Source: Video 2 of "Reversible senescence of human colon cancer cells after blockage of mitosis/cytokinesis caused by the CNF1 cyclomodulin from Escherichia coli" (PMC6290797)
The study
The authors expose cultured human colon cancer cells (HCT-116) to CNF1, a protein toxin made by some pathogenic Escherichia coli that activates Rho-family small GTPases, and follow what happens to the cells' shape, cell cycle and fate by time-lapse microscopy and other assays.

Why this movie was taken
It is the control without toxin, to be compared with a movie of cells treated with 5 nM CNF1. HCT-116 cells were seeded at low density on a 35-mm dish and kept at 37 °C with 5% CO2 on an inverted microscope. The images are phase contrast, so there is no fluorescent marker or stain; grey levels and bright halos come from the optics. There is a single panel. One frame was taken every 10 min; the printed clock (h:min) runs from 00:00 to 24:00. The white scale bar is 50 µm.

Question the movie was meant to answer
Without CNF1, how do HCT-116 cells behave over about a day, in shape, in number, and in whether and how they divide?

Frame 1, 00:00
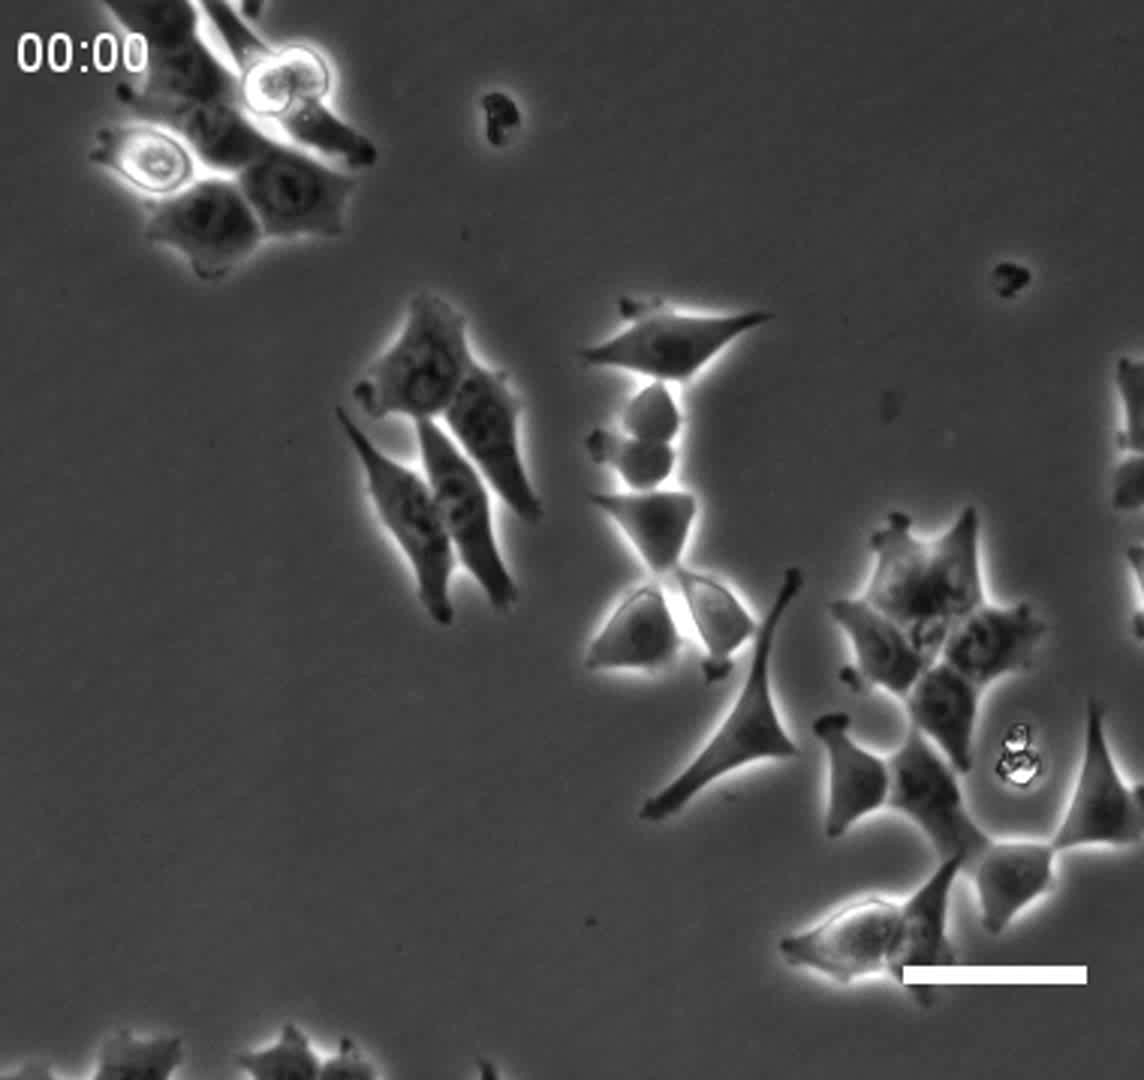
HCT-116 cells are epithelial colon cancer cells that grip the dish through integrin adhesions, hold on to neighbours through cadherin junctions, and take their shape from an actomyosin cytoskeleton steered by Rho, Rac and Cdc42. These GTPases normally cycle on and off, so a cell can spread, retract, round up for mitosis, and close a RhoA-driven contractile ring to separate its daughters. CNF1 deamidates one glutamine in them and locks them on. This toxin-free culture shows what intact cycling allows; from other work, HCT-116 doubles in a little under a day, so 24 h should cover about one cycle per cell.

At the start the population is sparse and attached, in small islands and chains with plenty of free substrate. Most cells are flat and phase-dark, many with a single nucleus and distinct nucleoli, as expected in interphase. Their polygonal, triangular or spindle shapes, drawn into tapered tips with small ruffled ends, suggest tension between a few adhesion sites; one spindle cell spans roughly 75 µm. In the upper-left island a bright, rounded doublet is probably finishing division, though a dying cell could look similar. Two small, tightly apposed cells in the central chain may be recent daughters. Later frames must test both guesses.

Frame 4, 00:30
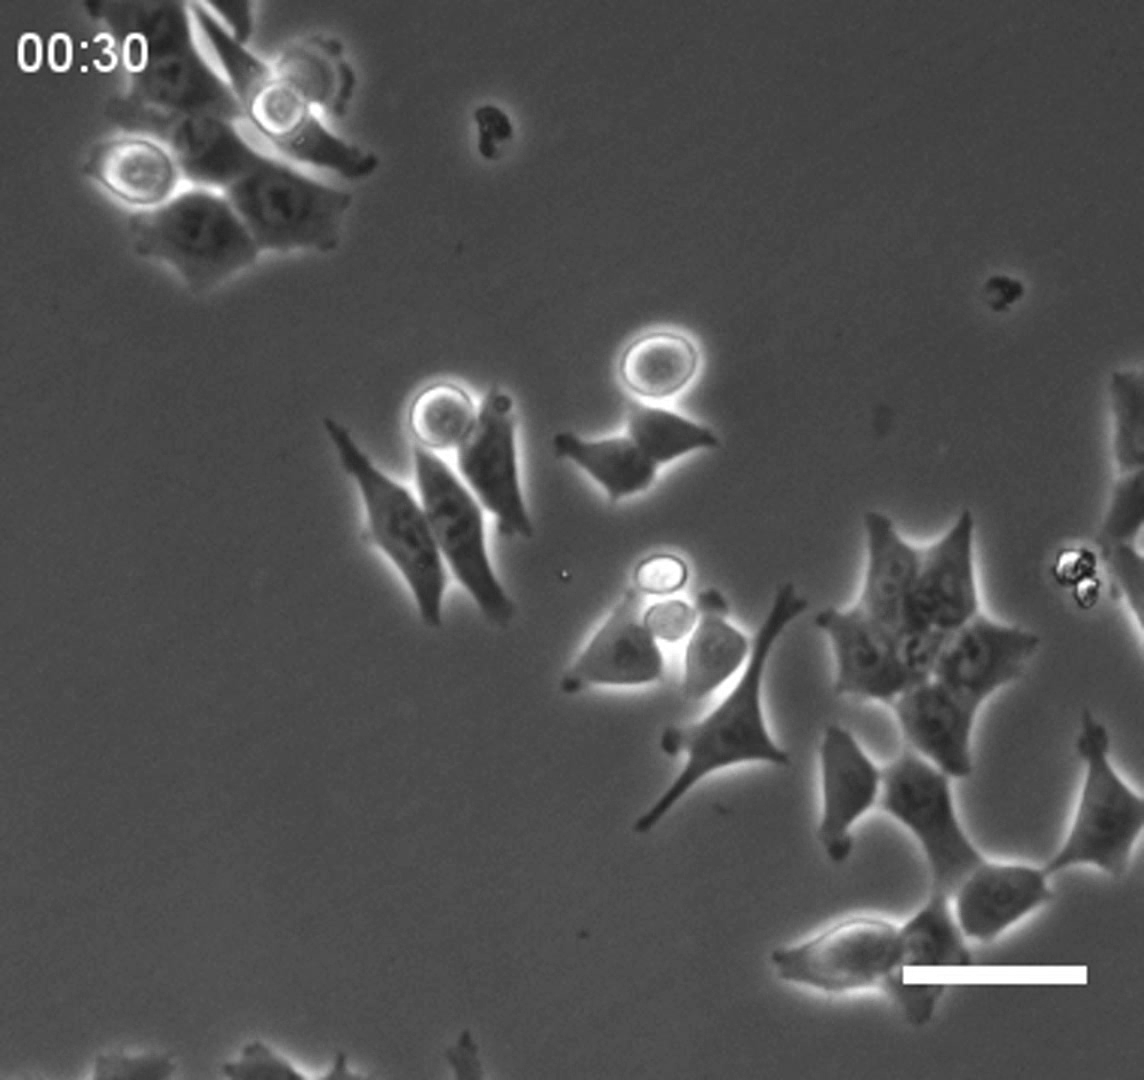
Several HCT-116 cells enter mitosis and at least one divides, so this culture is actively cycling. The triangular chain cell rounds within 10 min, and by 00:30 two apposed bodies replace it. Rounding probably reflects Cdk1-driven loosening of adhesions plus a RhoA-stiffened cortex under rising internal pressure; after anaphase, RhoA would concentrate at the equator to drive the contractile ring.

Two more cells round up between 00:20 and 00:30: the spindle cell heading the chain and the uppermost cell of the neighbouring cluster. The latter had already pulled in and lost its clear nuclear outline by 00:20, consistent with prophase or nuclear envelope breakdown, while the spindle cell kept its tapered tips until then, so the collapse itself is fast.

The earlier guesses hold up. One half of the bright doublet flattens with a ruffled margin, favouring division over death, and the small chain pair spreads in opposite directions while staying attached, as daughters re-entering interphase would.

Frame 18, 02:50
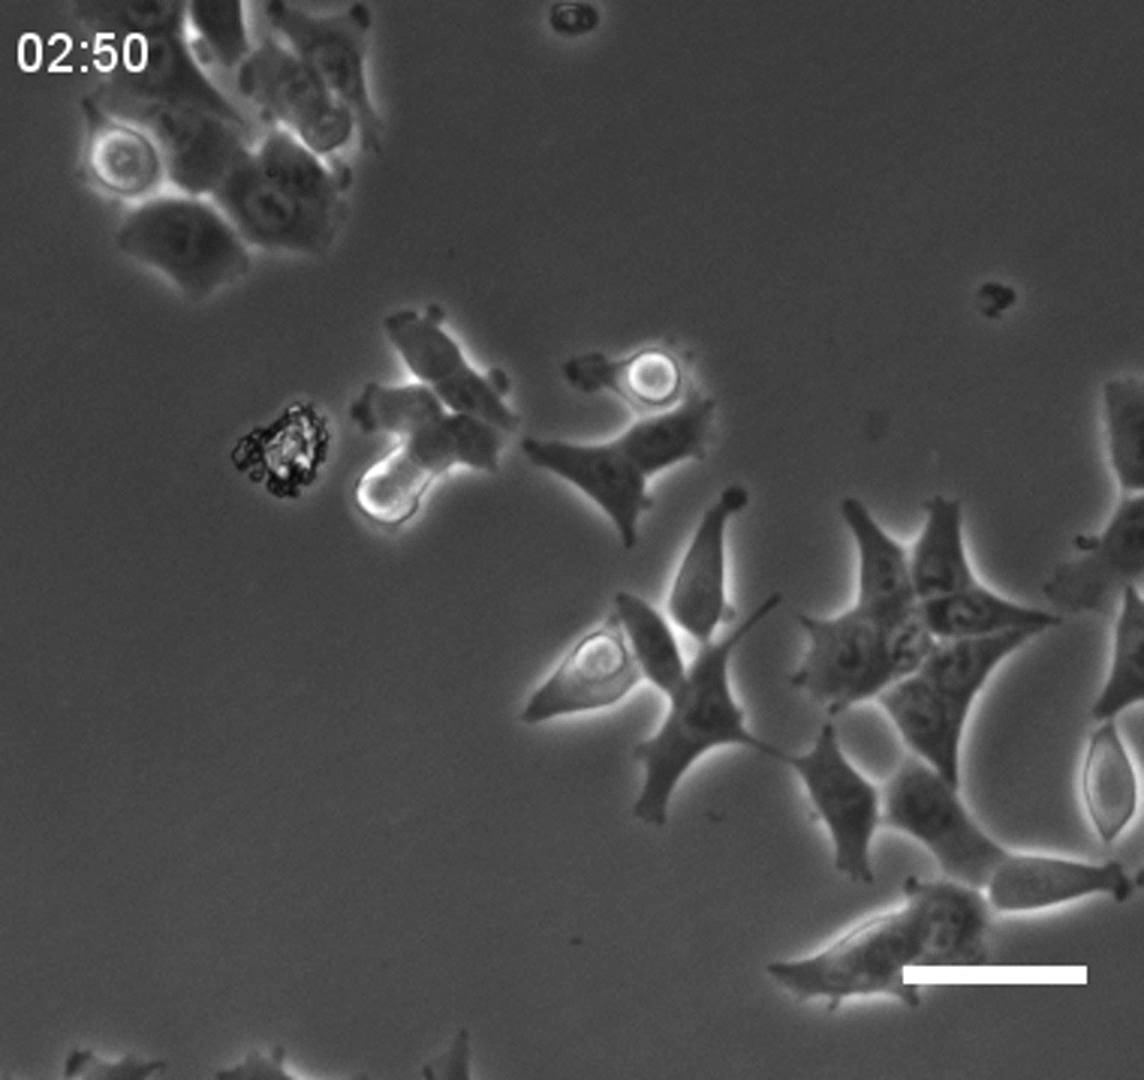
HCT-116 cells complete a burst of mitoses, with rounding, cleavage and re-spreading in quick succession. In the four-cell spindle group, the already rounded cell has cleaved by 00:50. Its central neighbour is flat at 00:40, round at 00:50 and two cells by 01:20, so its division takes about 40 min or less. The other two are round by 01:20. One has cleaved by 02:00; the other probably has too, but overlap obscures the count. Such close timing suggests a clone of related cells, although chance could also explain it.

The upper-left island also divides: a spindle cell pulls in its tips by 01:30, is round by 01:50 and is two bodies by 02:10, which dim over their neighbours by 02:50.

By 02:50 most daughters have flattened and put out ruffled tips, probably as RhoA-driven contraction yields to Rac-driven protrusion and new integrin adhesions. Sisters do not always spread together: of the separate pair cleaved by 00:50, one flattens while the other apparently stays round on top of it. A daughter of the triangular chain cell also stays round, over or inside a flat triangular neighbour, so slow spreading or cell-in-cell uptake is possible.

A round body in the upper-left island stays undivided throughout, from mitotic delay or poor attachment. The star-shaped island stays in interphase.

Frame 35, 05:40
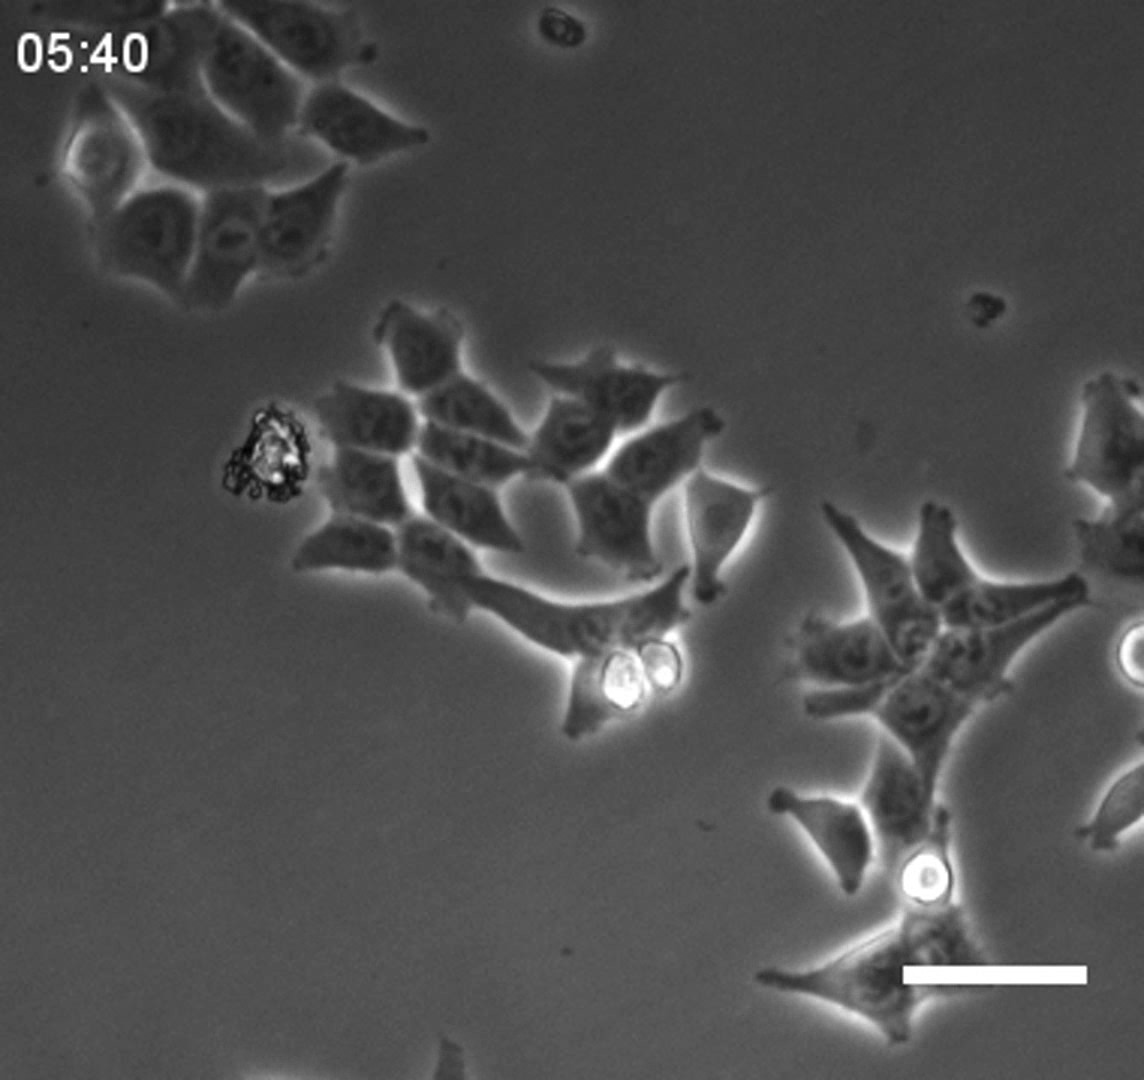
HCT-116 cells keep dividing while earlier daughters return to interphase. The spindle group is now about eight flat cells where there were four, supporting division of all four. The delayed upper sister stays rounded until about 04:20 and flattens by 05:10, so slow re-spreading explains it. The round body in the upper-left island is dimming at last without having divided, arguing against death.

Near the star-shaped cell, the triangular cell rounds by 03:00 beside the still-round body it carried, and the two become three similar bodies by 03:20, which spread into flat cells by 05:10. The carrier probably divided beside its rounded neighbour, which argues against stable cell-in-cell uptake, although overlap with the small spindle cell leaves the count a little uncertain.

New mitoses follow. An edge cell rounds by 03:10 and is two bodies by 03:30. A lower-chain cell is spherical by 04:10 and two bodies by 04:30; one daughter dims and spreads while the other stays bright and round on top of it at 05:40, another sister lag. The star-shaped cell withdraws its long process, is a sphere by 05:20 and leaves two bright bodies by 05:40, probably daughters. These cells go from sphere to two bodies in about 20 min, which fits rapid anaphase and RhoA-driven cleavage.

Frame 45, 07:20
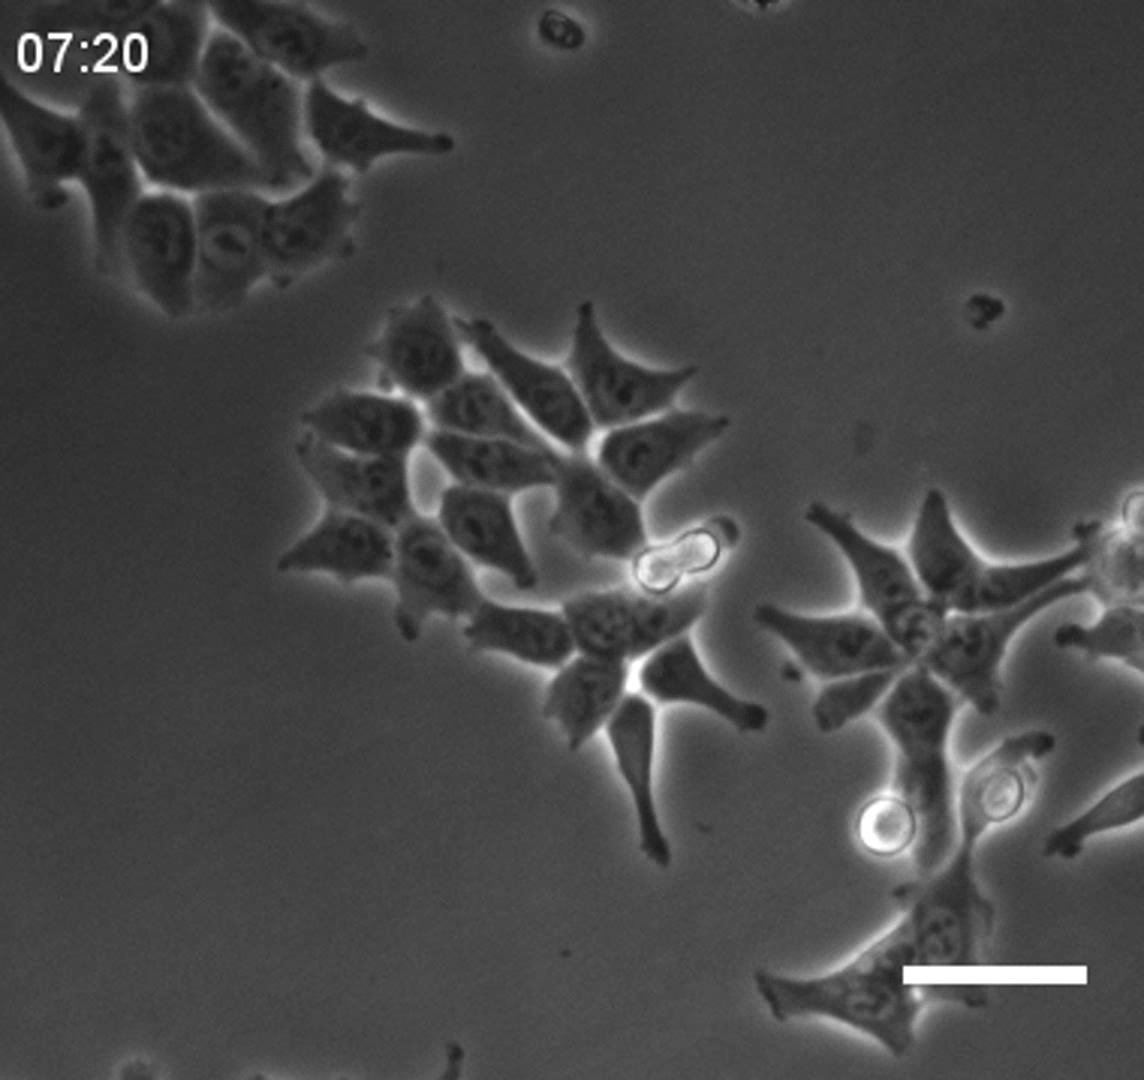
HCT-116 cells continue dividing asynchronously, and the division cycle runs quickly. The triangular cell beside the central cluster narrows and thickens from 05:40, rounds by 06:40, and is two-lobed by 07:00. At 07:20 it remains an hourglass pair, as expected for daughters still joined after a RhoA-driven ring has closed between them. A cell at the right edge rounds by 06:00 and is double by 06:20, though the frame cuts it off. The triangular cell beside the lower chain, below the star-shaped island, stays attached until 07:00 and is round by 07:10, probably entering mitosis.

The two bright bodies left by the star-shaped cell flatten from 06:00 and become two tapered cells crawling outward, which supports division over death. In the lower chain, the late daughter stays round until 07:00 while a ruffled process extends beside it, then dims. Slow re-spreading fits best, although overlap with its sister hides its outline.

The eight-cell group keeps distinct nuclei and stays flat, consistent with early interphase after its burst. The long-rounded cell of the upper-left island spreads by 06:10.

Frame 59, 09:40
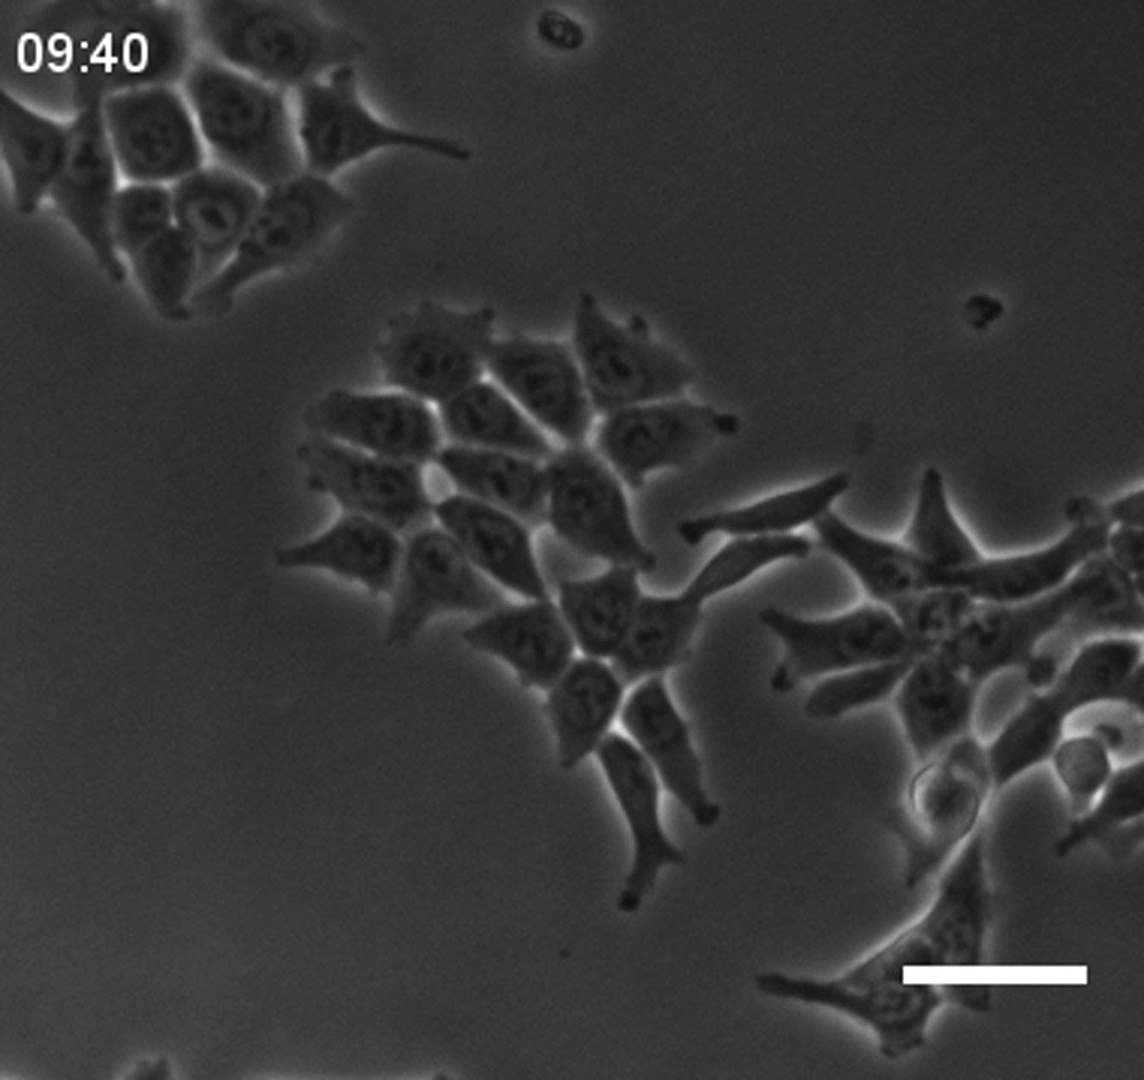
HCT-116 cells complete three more divisions, and their daughters re-spread at different rates. Beside the central cluster, the hourglass pair separates into flat cells by 08:10, which elongate and bridge the cluster to the star-shaped island by 09:40. In the upper-left island, a cell still flat at 07:40 is round by 08:00 and cleaved by 08:20. By 09:20 its small daughters lie flat against their neighbours, so junctions are probably kept or quickly rebuilt. The rounded cell beside the lower chain is two bodies by 07:30, confirming mitosis, but at least one stays rounded and overlapping at 09:40.

The late lower-chain daughter moves off the adjacent process by 08:10 as a separate oval cell, arguing against uptake. It remains poorly spread; its fate is open.

A cell in the lower central cluster extends a process to the star-shaped island, thins it to a fibre by 08:50, and withdraws it by 09:40 while extending elsewhere. Such reversibility fits Rac-driven protrusion alternating with RhoA-driven retraction, though GTPase activity is not measured here.

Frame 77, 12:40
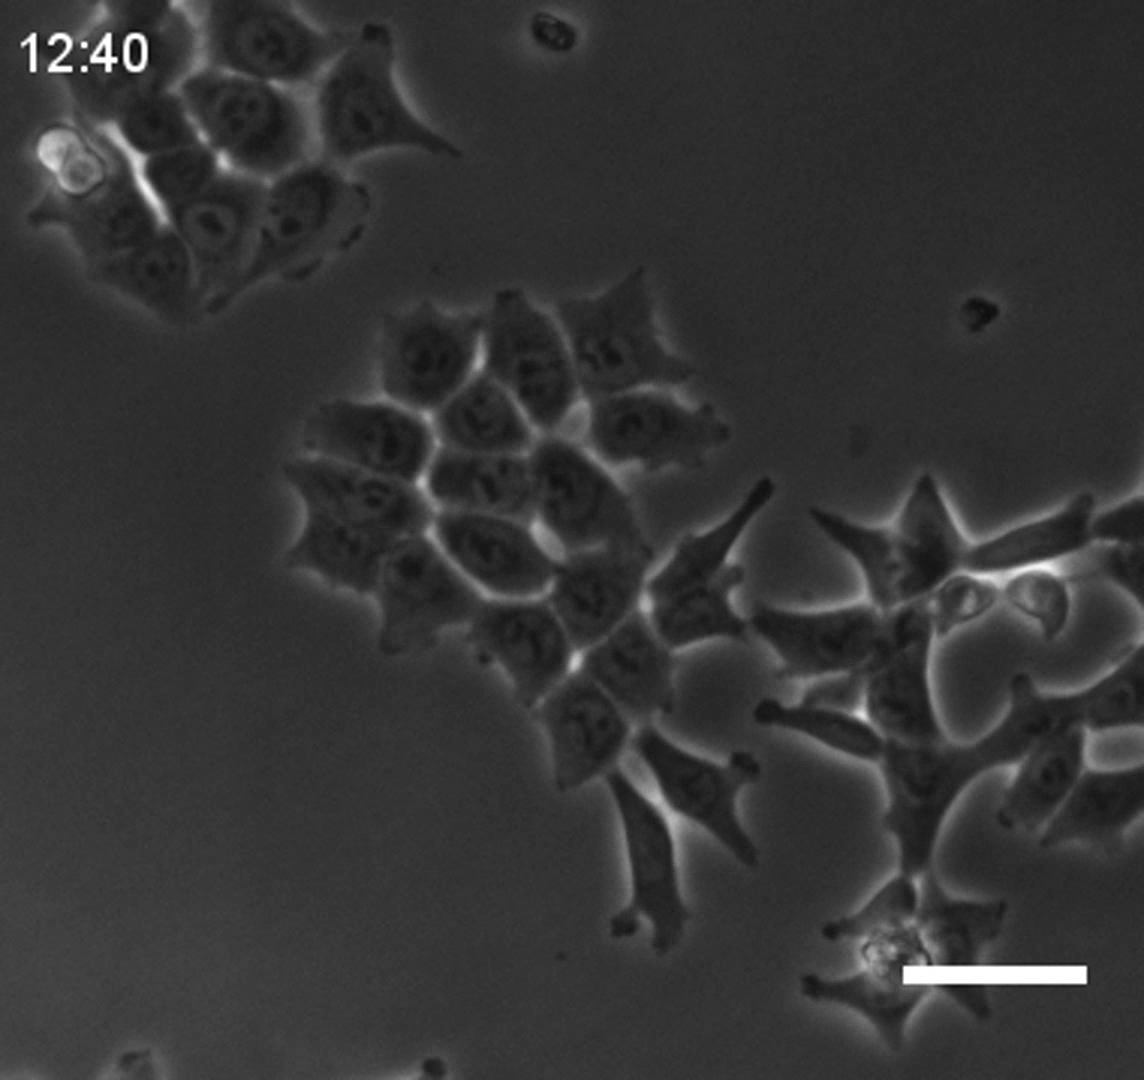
HCT-116 cells keep dividing, while late-spreading daughters settle. In the upper-left island, a flat square cell is round by 11:10 and two bodies by 11:30; its small daughters lie flat by 12:40. Its left-edge neighbour is a sphere by 11:20 and a doublet by 11:50, still bright and barely spread at 12:40. In the right-hand group, formerly the star-shaped island, a cell rounds by 12:10 and is two separating bodies by 12:40, so these cells go from sphere to two bodies in about 20 to 30 min.

The rounded, overlapping daughter beside the lower chain flattens with ruffled margins by 10:40. The separate oval cell also appears to spread, supporting slow re-spreading.

At the bottom of the chain, a cell turns bright and granular between 11:40 and 12:10, with irregular blebs still present at 12:40. Apoptosis is likely, but violent blebbing during division could look similar.

The central cluster stays in interphase; its bridge to the neighbouring group thins and detaches by about 11:20 as its cells pull back, probably under actomyosin tension.

